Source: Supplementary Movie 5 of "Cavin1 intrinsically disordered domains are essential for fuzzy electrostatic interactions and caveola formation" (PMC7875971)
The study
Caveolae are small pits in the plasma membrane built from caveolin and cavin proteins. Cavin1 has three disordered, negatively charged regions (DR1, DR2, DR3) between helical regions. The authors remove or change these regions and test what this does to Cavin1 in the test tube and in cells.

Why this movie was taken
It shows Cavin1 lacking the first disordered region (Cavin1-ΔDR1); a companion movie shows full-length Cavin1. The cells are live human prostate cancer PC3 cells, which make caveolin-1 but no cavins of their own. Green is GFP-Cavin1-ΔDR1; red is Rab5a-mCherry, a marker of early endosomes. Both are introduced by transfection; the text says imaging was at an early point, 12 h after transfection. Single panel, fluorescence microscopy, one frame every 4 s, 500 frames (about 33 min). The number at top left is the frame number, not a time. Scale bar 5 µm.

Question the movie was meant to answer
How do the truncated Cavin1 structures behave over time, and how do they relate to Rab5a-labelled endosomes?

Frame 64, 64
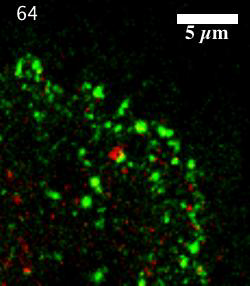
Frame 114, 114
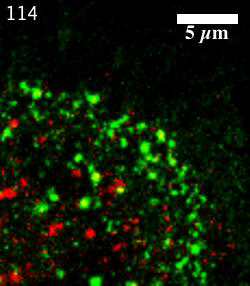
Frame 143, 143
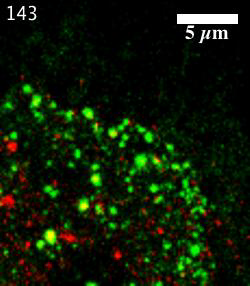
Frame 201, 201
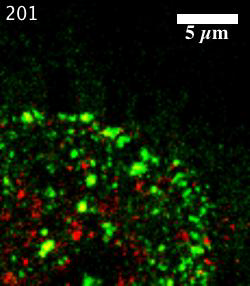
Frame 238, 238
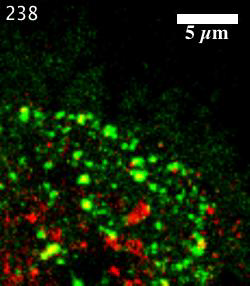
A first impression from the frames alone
A Cavin1-ΔDR1 body may acquire lasting Rab5a signal at the moment it touches an endosome. Frames: at 114–115 this body is diffuse and almost purely GFP. By 129 it has moved inward, is compact, touches a Rab5a endosome and has a strong Rab5a-channel core. By 201 the endosome has separated, but the body keeps that core, and a similarly placed body still has it at 500. The notes treat the separation as evidence against fusion and do not discuss the signal left behind. Inference: brief contact could deposit Rab5a or a patch of endosomal membrane (kiss-and-run), or the body could be a Cavin1-rich compartment that turns Rab5a-positive. Alternatives: the body also brightens in GFP and may come into focus, which would raise bleed-through, and its identity between 115 and 129 is probable rather than certain.

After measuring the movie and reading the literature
One caveola-protein cluster turns endosome-marker positive on contact
In one event in one cell, a large cluster of shortened caveola-coat protein became positive for an early-endosome marker within one four-second frame of touching an endosome and kept the signal for 25 minutes, whereas most other contacts in the same movie left no lasting signal.

The decisive controls (unsaturated data, GFP-only cells, a second endosome marker) cannot be run on this file, and the lasting gain was rare: 2 of 100 followed contacts by red-poor bodies, including the event reported here and one small object I did not verify. The claim is therefore about one body in one cell.

That body is well documented. A large inner Cavin1-ΔDR1 assembly was followed frame by frame and by a second tracker from 111 to 500. It is green with weak red until frame 128. One 4 s frame later its mean red has risen from 53 to 134 per pixel, in the same frame that the gap to a Rab5a endosome closes from 4 pixels to 1. A red endosome then moves off, yet the body keeps about 140-170 per pixel for 25 minutes.

GFP leaking into red is the main worry: brighter puncta are redder throughout, the body was brightening, and its saturated area also rose at the step. But estimated GFP peak rose about 10% while red rose 2.2-fold, and at equal green saturation the body is over twice as red afterwards, though only two earlier frames match. A partial contribution stays possible.

The mechanism is untested. Two red endosomes, not one, are there at 128; a three-lobed red chain follows, then the body's core plus one spot. Red outside falls as the body gains, but by 132 the loss is twice the gain and totals fluctuate, so conservation is only suggestive. Whole capture of one endosome fits at least as well as a patch left by kiss-and-run, and neither fusion nor docking is resolved.

Contact clearly does not usually do this. Of 116 contact onsets by red-poor bodies, 4 show a comparable jump, against 7 of 4,297 overlapping windows without contact. Twenty-six contacts by already-red bodies showed none. Another large body reddened slowly without an obvious contact step.

The paper comes close. Fig. 6f uses this same body at frames 138-143 as stable co-localisation, and the discussion proposes caveolae trapped during endosomal fusion. Its fixed-cell figures mostly show endosomes surrounding such bodies, which fits docking. The acquisition ten frames earlier is not shown. Caveolin endosomes with and without Rab5 and Rab5 kiss-and-run are known. What remains new is one well-timed acquisition, an interesting single case and not a rule.

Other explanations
1. GFP bleed-through, clipping or focus (about 15%). For: red rises with green across puncta, green was brightening and saturated area jumped 26 to 36 px. Against: GFP +10% vs red x2.2; two-fold difference at matched saturation (n=2 before); a similarly bright red-poor body. Assumes linear display and Gaussian spots.
2. Red already on the body coming into plane, or a chance coincidence (about 15%). For: weak red at 117-118 and 124-128, an orange neighbour at 100-104; jumps also occur away from contact, 7 of 4,297 windows; lasting gain is not the usual result of contact. Against: gap closes in the same frame and nearby red falls.
3. Recruitment of Rab5a from cytosol (about 10%). For: the 'right' body reddens slowly over frames 60-150 without an obvious contact step. Against here: complete in one 4 s frame.
4. Two different bodies: effectively excluded by two trackers.
5. Endosome lying above or below by chance: hard to reconcile with 25 min of joint movement.

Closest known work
Nearest: PMC7875971 (source, opened): same body and stable Rab5a association. What is left as new: the timing of one acquisition event (one frame, at contact) and that most contacts do not cause it.
PMC4410672 (opened passages): endogenous caveolin-1-GFP endosomes, some Rab5-mCherry positive and many not; wild-type cavin, no acquisition followed.
PMC9359993 (opened passages): Rab5 vesicles fuse with or kiss-and-run on SNX1 sorting endosomes in live imaging; no caveolar coat.
PMC7939723 (review, opened passages): budded caveolae can fuse with early endosomes.
Pelkmans & Zerial 2005, Nature 436:128 (not opened, seen only as a reference): kiss-and-run recycling of caveolae.
None of 8 searches returned a Cavin1 assembly seen to gain Rab5 on contact.

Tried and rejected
Identity swap (two trackers; rejected). Duplicate or spliced frames: none; no global jump at 128-129. Global red gain: rises slowly through the movie, no step at 128-129 in two neighbouring bodies. Pure bleed-through: disfavoured, not eliminated.
My first tracker hopped at 151-153 and 178-181; seeded tracking was used, brief dips remain. My first search of red-poor bodies (85 onsets, 2 jumps, 0 of 3,361 controls) missed the known event, so its negative result does not count; it was replaced by a check, which recovers it. Full-length Cavin1 brightness bins were contaminated by the scale bar and not used.

